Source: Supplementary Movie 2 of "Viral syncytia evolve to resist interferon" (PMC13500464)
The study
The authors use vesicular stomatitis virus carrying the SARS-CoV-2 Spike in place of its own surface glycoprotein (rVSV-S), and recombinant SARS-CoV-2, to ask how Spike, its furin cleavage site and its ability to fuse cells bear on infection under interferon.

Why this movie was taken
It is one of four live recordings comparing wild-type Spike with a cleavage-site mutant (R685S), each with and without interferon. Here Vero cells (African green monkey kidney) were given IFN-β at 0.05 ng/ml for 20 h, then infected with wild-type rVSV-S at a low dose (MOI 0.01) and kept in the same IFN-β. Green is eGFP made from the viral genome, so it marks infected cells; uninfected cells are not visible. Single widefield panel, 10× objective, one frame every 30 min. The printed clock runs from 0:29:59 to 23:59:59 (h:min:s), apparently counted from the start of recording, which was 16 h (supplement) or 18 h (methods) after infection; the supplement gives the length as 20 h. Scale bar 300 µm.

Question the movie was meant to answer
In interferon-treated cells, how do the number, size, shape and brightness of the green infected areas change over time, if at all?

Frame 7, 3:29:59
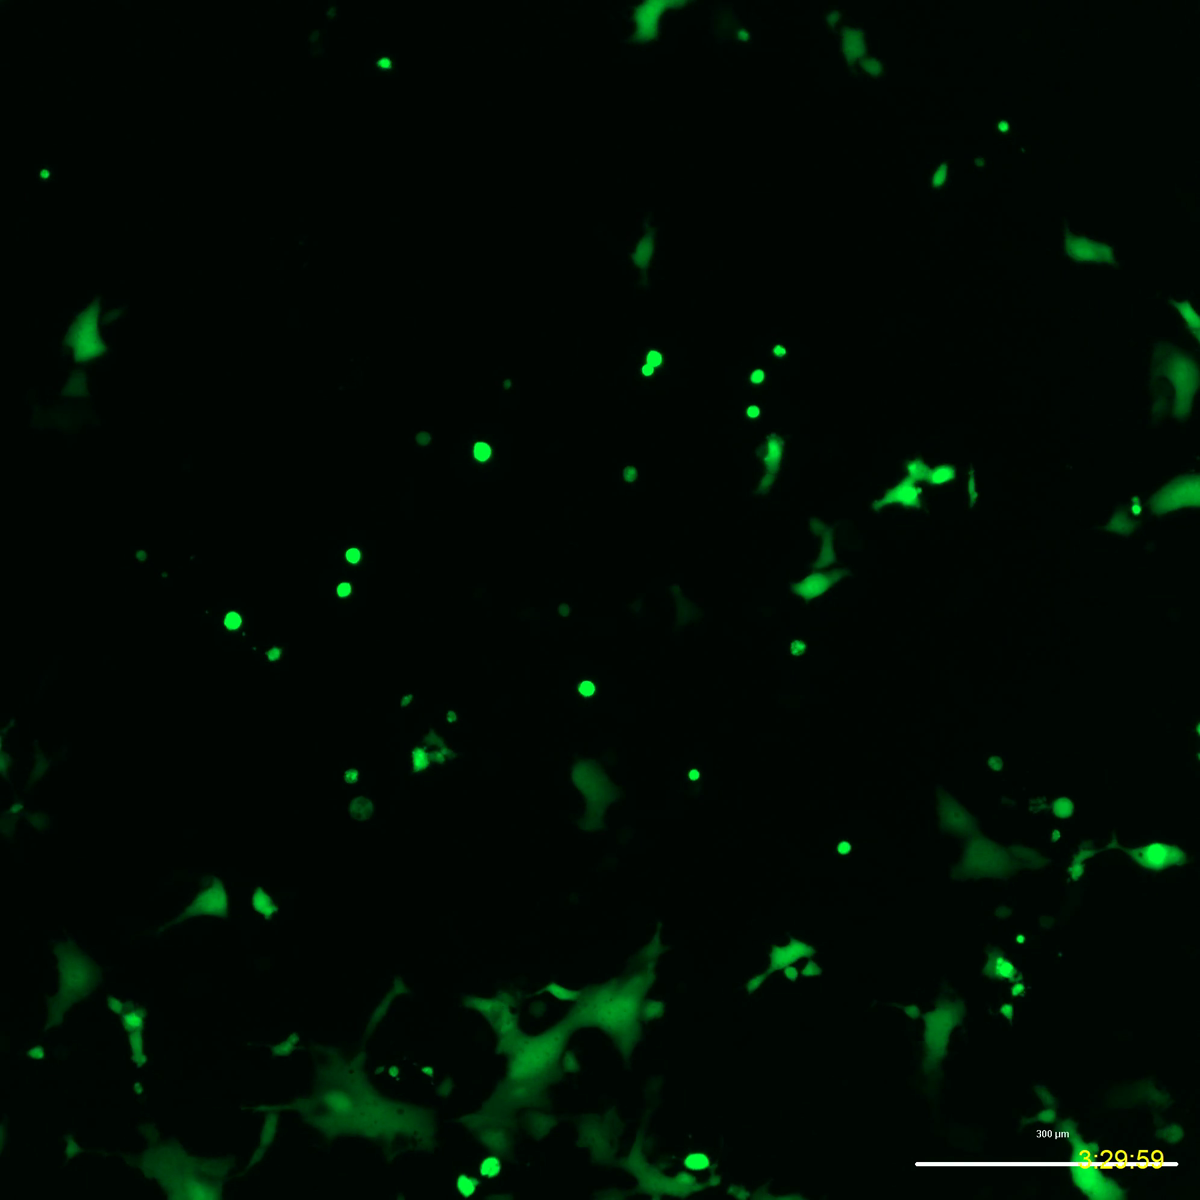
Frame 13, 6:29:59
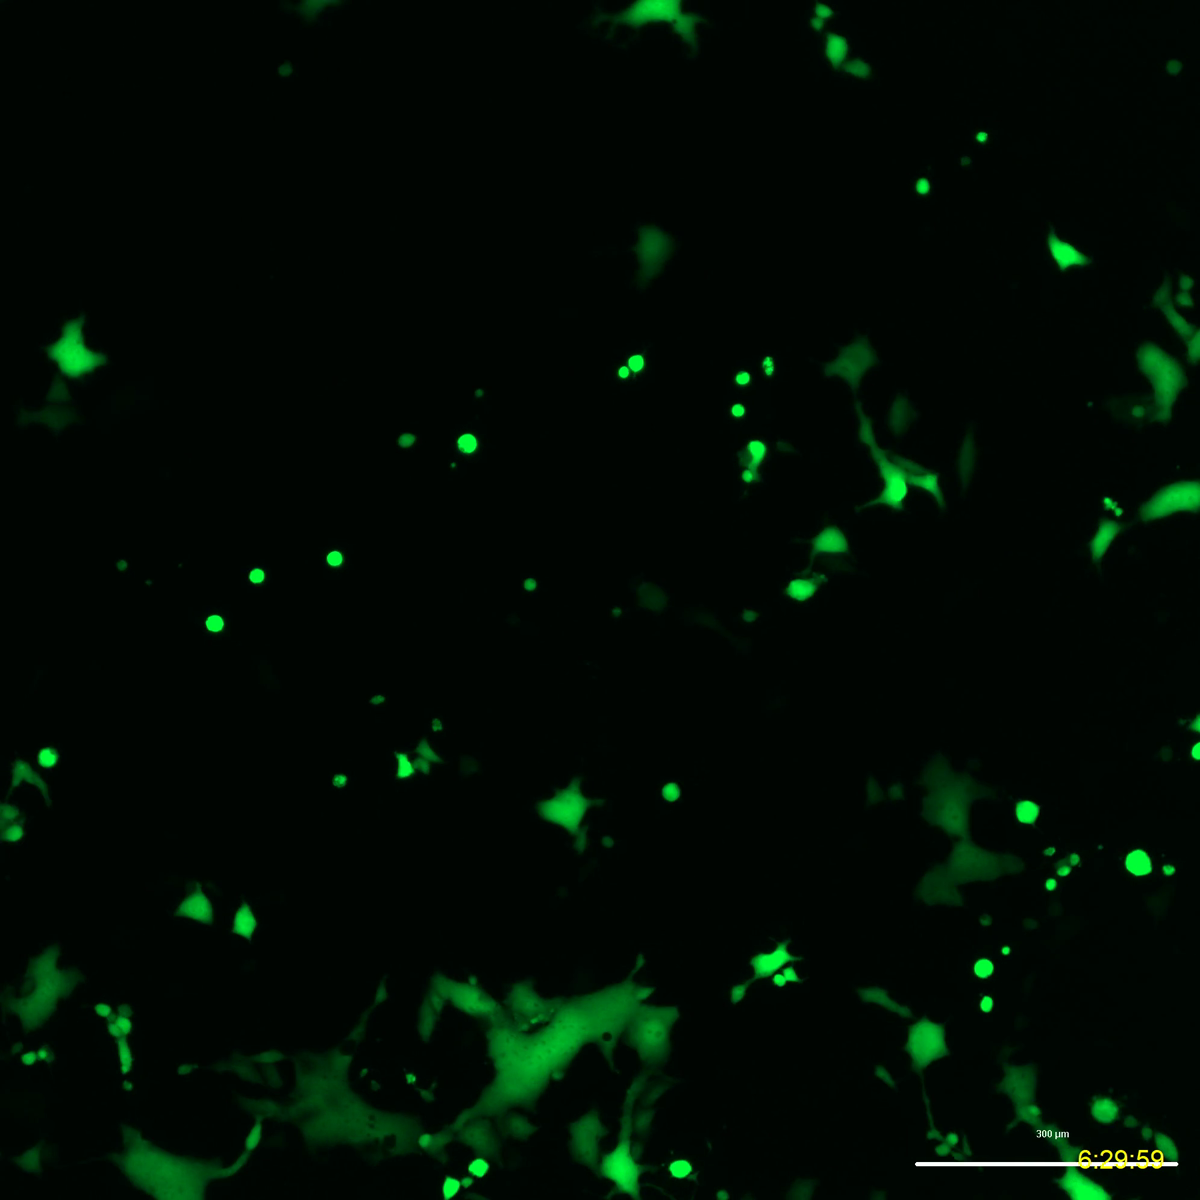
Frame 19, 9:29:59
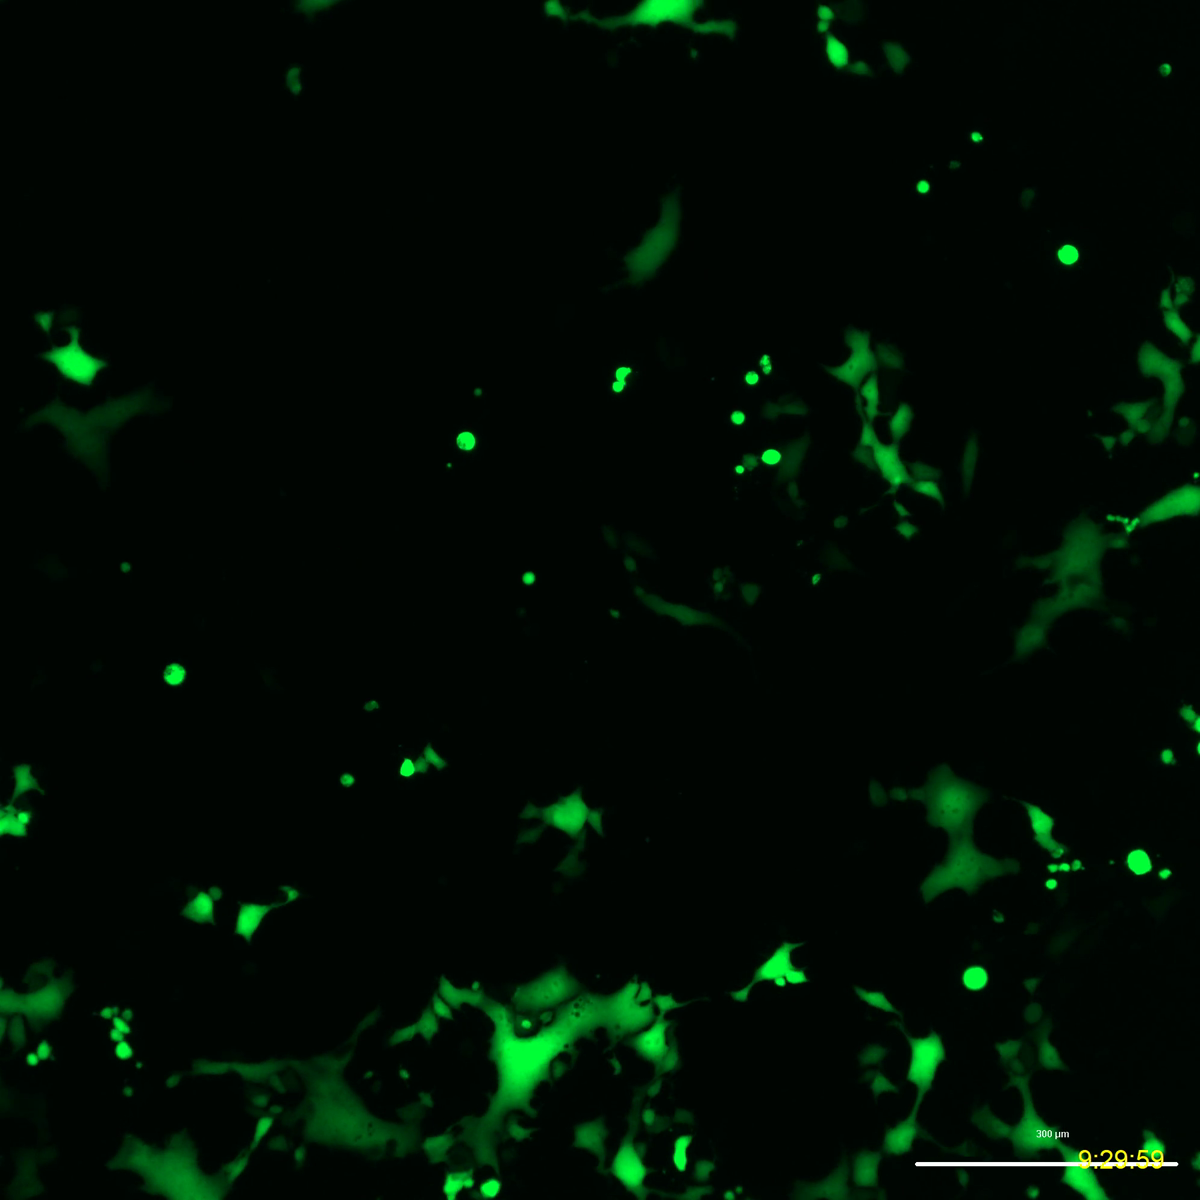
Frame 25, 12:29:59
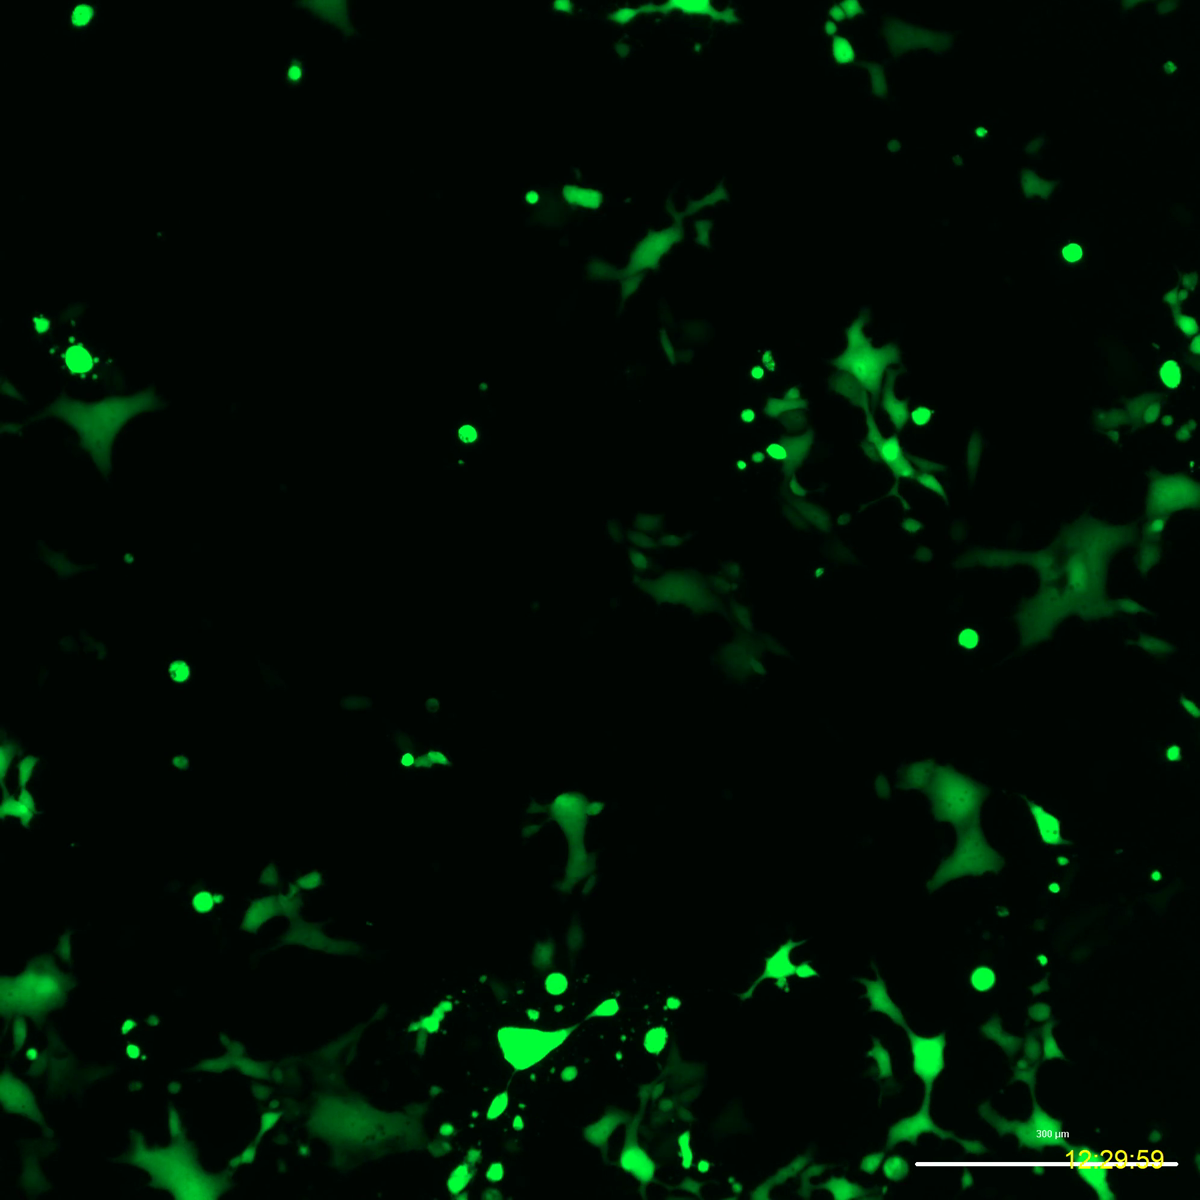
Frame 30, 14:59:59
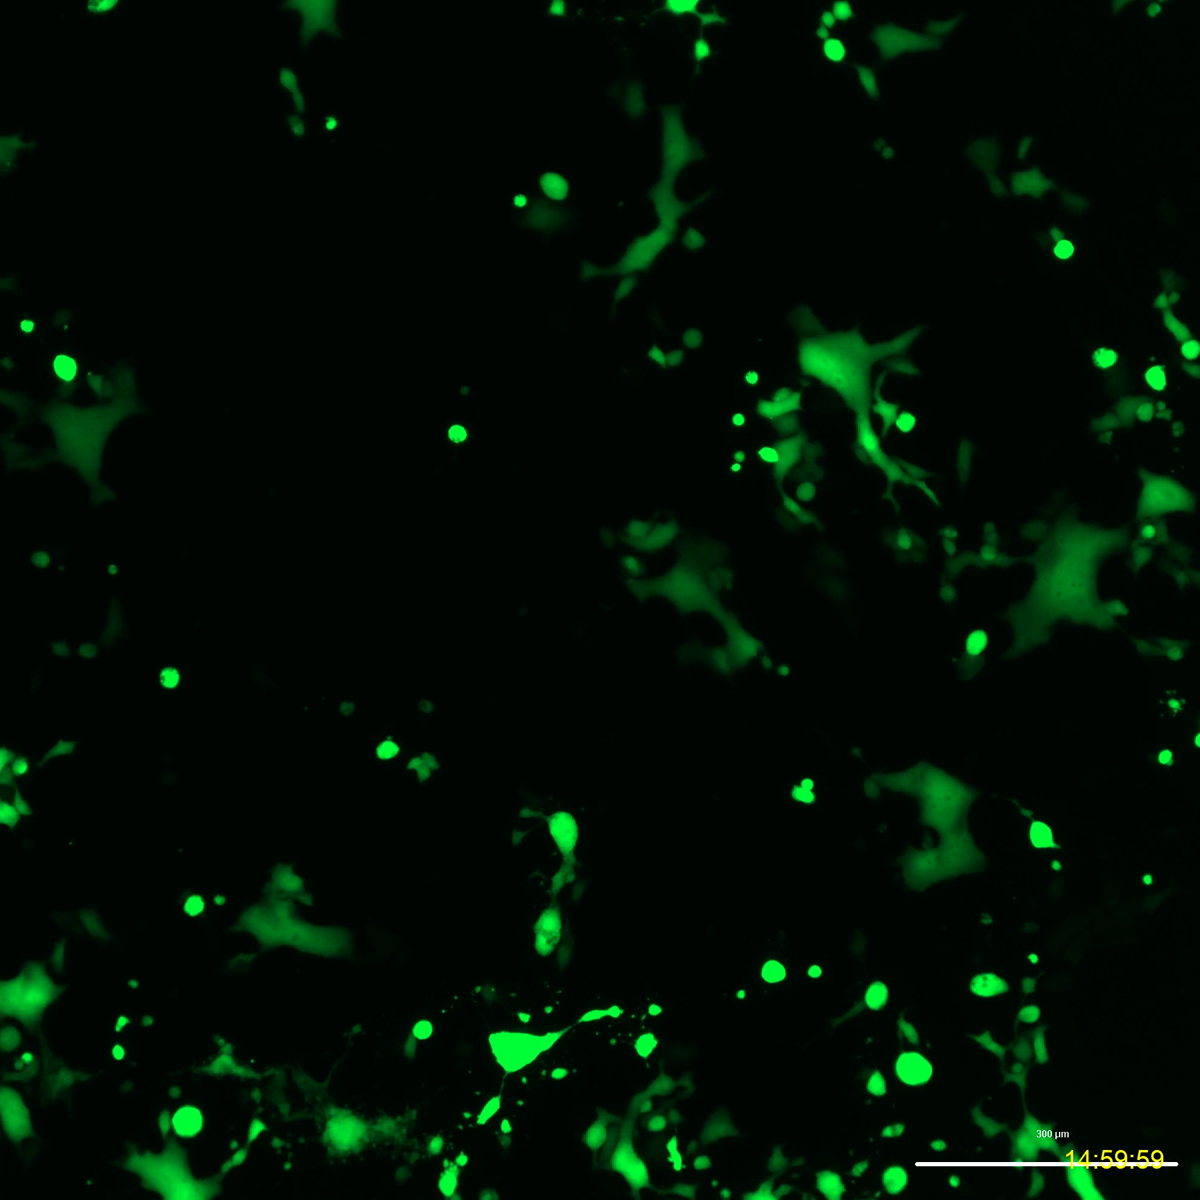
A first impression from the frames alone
Infected masses curve around persistent round eGFP-negative islands without filling them. Frames: several foci have smooth concave edges around roughly circular dark gaps tens of micrometres wide. The gap beside the paired mass has infected cytoplasm on two sides from about 5:00 and is still dark many hours later. The gap next to the many-armed body holds small bright dots. The central focus later forms a C around a similar dark area. Knowledge: adherent cells form smooth concave contractile edges over cell-free space. Inference: these are either bare patches left by dead first-infected cells (the dots favour this for one gap) or islands of neighbours that interferon has made resistant to fusion. The second reading would show interferon protection at single-cell scale, directly touching a fusogenic focus.

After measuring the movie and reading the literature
Fused infected cells curve around dark gaps
In one movie, large fused, virus-infected cells bend in smooth curves around three dark gaps that stay unfilled for hours, but the movie cannot show whether the gaps hold protected cells, ordinary uninfected cells or no cells.

The decisive tests cannot be run. Uninfected cells are invisible and there is no nuclear dye, phase image, actin label or interferon reporter, so what fills the gaps and what shapes the edges stay untested.

What is seen: all three gaps named by the first reader are real and stay dark. The gap by the many-armed body has an inscribed radius of 31-50 µm and is 72-90% surrounded from frame 5 to 23; the gap beside the paired mass has 25-31 µm radius and is at background until its right-hand neighbour breaks up at frames 33-35; the central gap is about 36 µm across and dark from frame 27 onward. Two of the three have cleanly circular walls. The first fits poorly before frame 11. Three other notches filled.

Inward circular arcs are a known shape of adherent cells under tension, and I infer the same here. In the second gap the arc stayed circular from frame 13 to 40, through the death of the cell opposite. Against this, its radius wandered, few arcs faced open ground (7 of 71 detections), and arcs were no more static than other edges, with slightly more of their length advancing (10% against 5%).

The interferon-resistant-island reading is neither supported nor excluded. Close to a mass, strongly enclosed pixels turned green slightly less often than open ones in four of four start frames (for example 29% against 38%); one band further out they did so more often in four of four (41% against 30%). These pixels are not independent. Debris in the first gap from frame 1 mildly favours space left by dead cells there, but it could lie on living cells.

Long smooth arcs were counted 58 times in this movie, 3 in untreated wild type and 9 in untreated R685S, with repeated counting across seven frames. Size matching keeps an excess for large objects, but it shrinks at a looser length cut-off and vanishes for small objects. With one field per condition, interferon, true fusion and crowding cannot be separated, so no interferon effect is claimed.

The paper's text that I read does not mention gaps. Supplementary Figs. 4-6 were viewed; Fig. 6a shows concave foci in a carpet of nuclei but cannot resolve one gap. Main Fig. 2h could not be opened. In short: a real, modest, probably ordinary pattern with unknown gap contents.

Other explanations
1. Fusion-resistant, interferon-conditioned islands (about 10%). FOR: in the nearest band (12-25 px), pixels at least 75% enclosed turned green within 12 h less often than pixels under 25% enclosed in 4 of 4 start frames (31/36, 29/38, 30/34, 35/38%); counting larger green objects only, 25/36, 23/37, 25/32, 30/36%. IFN can suppress fusion by some viral proteins. AGAINST: at 25-45 px the order reversed in 4 of 4 (38/31, 41/30, 37/29, 36/28%), and 50-75% enclosed pixels filled most often in most comparisons. Pixels and start frames are not independent, so the test is mixed and does not exclude this rival. Three notches filled. The paper states IFN at tested doses does not block Spike-mediated Vero syncytia.
2. Ordinary susceptible cells not yet fused (about 35% for a given gap). FOR: most dark pixels beside a mass stay dark and edges barely move; nuclei surround concave foci in Supplementary Fig. 6a. AGAINST: nothing decisive; single gaps are unresolved there.
3. Threshold, drift or compression artefact (under 5%): gaps persist at thresholds 4, 8 and 15 after registration.
4. Selection of gaps by eye in a branching pattern: can explain persistence, not the circular walls of gaps 2 and 3.

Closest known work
Nearest, opened at passages: PMC8391736. Cells on cross patterns form inward, near-circular contractile arcs (error about 2%) over non-adhesive areas. Same geometry; left as new is only that borders of Spike syncytia in one movie show it too, with no actin evidence.
PMC3554583, opened at passages: IFITM/IFN suppress fusion by several viral proteins but spare one; no islands beside a syncytium.
PMC12691665, opened at passages: VSV-Spike syncytia and fitness; nothing on gaps in those passages.
PMC4309897 (abstract only): epithelial gap closure over non-adherent ground; those gaps close.
PMC10912784 (abstract only): IFN response varies with position in a colony; no syncytia.

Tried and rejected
Silhouettes of uninfected cells in averaged frames: flat quantised floor, uninformative. Enclosure as predictor of staying dark: opposite signs in two distance bands. Closed holes over 150 px: 1-5 per frame in Movie 2, 0-4 in Movies 1 and 3; no separation. Concave contour fraction: 0.30-0.38 in Movies 1-3, no separation. Arc excess depends on size and cut-off: none for objects of 1500-3000 px at 35 µm (0.27, 0.26, 0.19/mm in Movies 2, 1, 3), modest at 6000-12000 px (1.94, 1.26, 1.00/mm); at 45 µm it is 0.69, 0.05, 0.11 (3000-6000 px) and 0.90, 0.25, 0.36 (6000-12000 px); above 12000 px the comparison movies have only 3 and 2 object-frames. Arc edges more static than others: no. Debris brightness traces as proof of bare substrate: inconclusive.

